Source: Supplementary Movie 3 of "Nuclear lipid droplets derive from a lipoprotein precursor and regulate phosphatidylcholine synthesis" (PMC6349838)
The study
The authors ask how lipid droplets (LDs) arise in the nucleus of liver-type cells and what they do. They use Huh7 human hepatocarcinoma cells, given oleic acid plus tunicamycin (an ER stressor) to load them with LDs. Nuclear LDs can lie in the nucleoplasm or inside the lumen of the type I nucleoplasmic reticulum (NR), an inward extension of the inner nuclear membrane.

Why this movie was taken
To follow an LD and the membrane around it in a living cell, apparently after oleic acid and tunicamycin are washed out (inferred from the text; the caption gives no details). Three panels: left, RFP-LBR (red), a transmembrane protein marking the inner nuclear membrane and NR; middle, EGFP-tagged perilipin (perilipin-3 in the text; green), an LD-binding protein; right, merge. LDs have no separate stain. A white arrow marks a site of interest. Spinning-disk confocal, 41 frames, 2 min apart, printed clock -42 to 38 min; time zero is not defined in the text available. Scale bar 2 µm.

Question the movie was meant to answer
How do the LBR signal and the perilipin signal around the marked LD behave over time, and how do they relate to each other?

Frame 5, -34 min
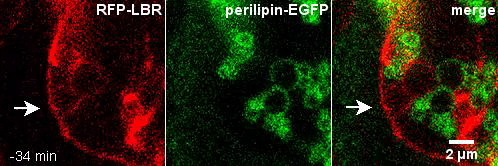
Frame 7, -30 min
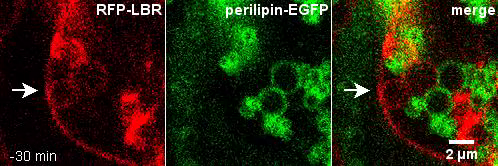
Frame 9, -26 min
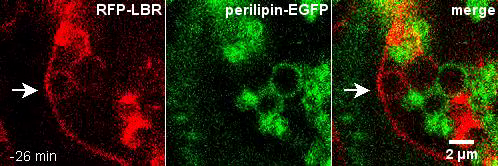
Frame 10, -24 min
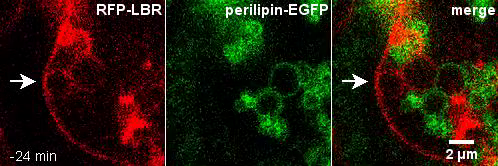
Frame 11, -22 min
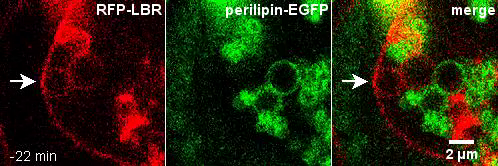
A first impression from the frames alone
Two touching enclosed profiles end in opposite states, with the breach confined to one. Seen: both profiles exclude perilipin before 0 min. Afterwards the marked one stays ringed for 38 min, while the neighbour remains a perilipin-dark gap between two coated droplets and is intermittently outlined by LBR. Inference: if the two shared an open lumen, perilipin entering one should reach the other. Either the lumens are separate, the connection is plugged by the droplet or by close membrane contact, or the neighbour's surface cannot bind perilipin, for example because it already carries lumenal proteins. The last option would mean that perilipin exclusion does not report the barrier alone.

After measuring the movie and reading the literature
One enclosed droplet opens; its neighbour stays uncoated
In one filmed liver-cell nucleus, a membrane-enclosed fat droplet suddenly becomes coated by an outside protein, while a membrane-ringed profile right beside it stays uncoated for the remaining 38 minutes.

In these cells fat droplets grow inside pockets of the inner nuclear membrane, marked by LBR. Perilipin-3 lies outside and coats a droplet only when it can reach its surface. The first reader noticed that of two touching pockets one opened and the other did not. This is one pair in one cell. Whether the second pocket holds a droplet, touches in depth, or shares a lumen with the first cannot be tested in this movie.

The perilipin observation holds. The marked profile gains a ring in one 2-minute step, from 8 to 49, and remains coated to 38 min. A background-corrected fit gives a change of +17.7 (CI 10.5 to 24.9) for the marked profile and -2.2 (CI -5.9 to 1.8) for the neighbour; a synthetic ring of 10 added to the neighbour is recovered, one of 5 is not. Some droplets move through focus near time zero and first appear as a cap; the marked ring does not.

The LBR side is softer. The neighbour keeps a faint ring in block averages, steady relative to the fading envelope, but in the stricter fit its decline and that of the marked droplet's free walls overlap, neither being significant. The 'intermittent' outline is single-frame noise on a faint ring. The claim of opposite states therefore rests on perilipin.

The simplest reading is that the neighbour has not opened yet. Pockets open one by one elsewhere: in Movie 2 one ring is lost while three others persist, and in Movie 1 one is lost while two persist; washout converts droplets over hours. A neighbour that is accessible but refuses perilipin is less likely, not excluded: 45.7% of nuclear droplets were CCTα-dominant, yet some ApoE-coated droplets carry perilipin-3.

The remaining question is topological. Electron micrographs show a pocket joined by a stalk to the nuclear cistern, and soluble lumenal proteins surround enclosed droplets. One might expect a breach to admit nuclear protein to connected pockets. That none is seen on a touching profile could mean a local seal, separate pockets, or too little free protein to show; the mechanism is untested.

The paper uses the movie only for the marked droplet, and I found no discussion of the neighbour there or in nine searches. It serves best as a built-in comparison for the published claim: same cell, same frames, no coat. Photobleaching a lumenal fluorophore across such a pair would test the connection.

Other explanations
1. The neighbour is accessible but its surface refuses perilipin (about 12%). For: 45.7% of 396 nuclear LDs in OA-treated cells were CCTα-dominant and 36.4% perilipin-3-dominant; soluble proteins do occupy the lumen; the neighbour's LBR ring is faint. Against: an LBR ring is still seen; ApoE-coated LDs can carry perilipin-3 (Supp Fig 3a), so lumenal proteins alone need not block it.
2. LBR-ringed pocket with no lipid droplet (about 8%). For: no LD stain; its core is no darker than some nucleoplasm; Movie 1 has LBR rings without obvious LD signal. Against: round and of stable radius for 80 min.
3. No contact in depth (about 5% as the whole explanation). For: single plane and some z movement. Against: both rings equatorial in the same frames with one unresolved septum. The neighbour would still be unopened.
4. Marked coat as a focus artefact (under 3%): no cap phase, and the LBR ring of similar size was in plane before.
Separate lumens, a droplet plug, membrane contact and resealing cannot be told apart here.

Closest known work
Nearest: PMC6349838 (opened; the source). Same: the event, the barrier logic, droplet-by-droplet loss of LBR rings, and coexistence of lumenal and nucleoplasmic LDs during washout (Fig 4b). Left as new: only that, in one live pair, the touching profile stays uncoated.
PMC8846306 (opened, keyword passages; review): restates emergence of lumenal LDs by rupture of type I NR; nothing found on neighbours.
PMC11077042 (opened, passages; Caco2): limited evidence for the lumenal route there; no live neighbour comparison found.
PMC13061601 (opened, passages; CLCC1): lumenal LDs in hepatoma cells lack perilipin-2, the same exclusion by enclosure; no rupture test found.
PMC7266991 and PMC12879034: listed by the search only, not opened.
Nine title-and-abstract searches gave no report of touching enclosed droplets in opposite states in live cells.

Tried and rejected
Focus shift as cause of the marked ring: rejected. Weak perilipin ring on the neighbour: not found by a background-corrected fit that recovers a synthetic ring of 10 but not 5. Core darkness as proof of a lipid droplet: rejected, nucleoplasm can be as dark. Neighbour overlapping the right-hand coated droplet: first circle fits suggested it, the axis profile shows abutting walls. Significant LBR loss on the marked droplet's free walls against retention on the neighbour: tested and not significant for either. Movie 1 touching small droplet: the tracker jumped to the large neighbour, so no number is used; that it keeps LBR material is by eye only. Movie 2 'right2' merged with another track, and Movie 1 'top' may follow the envelope; both dropped.

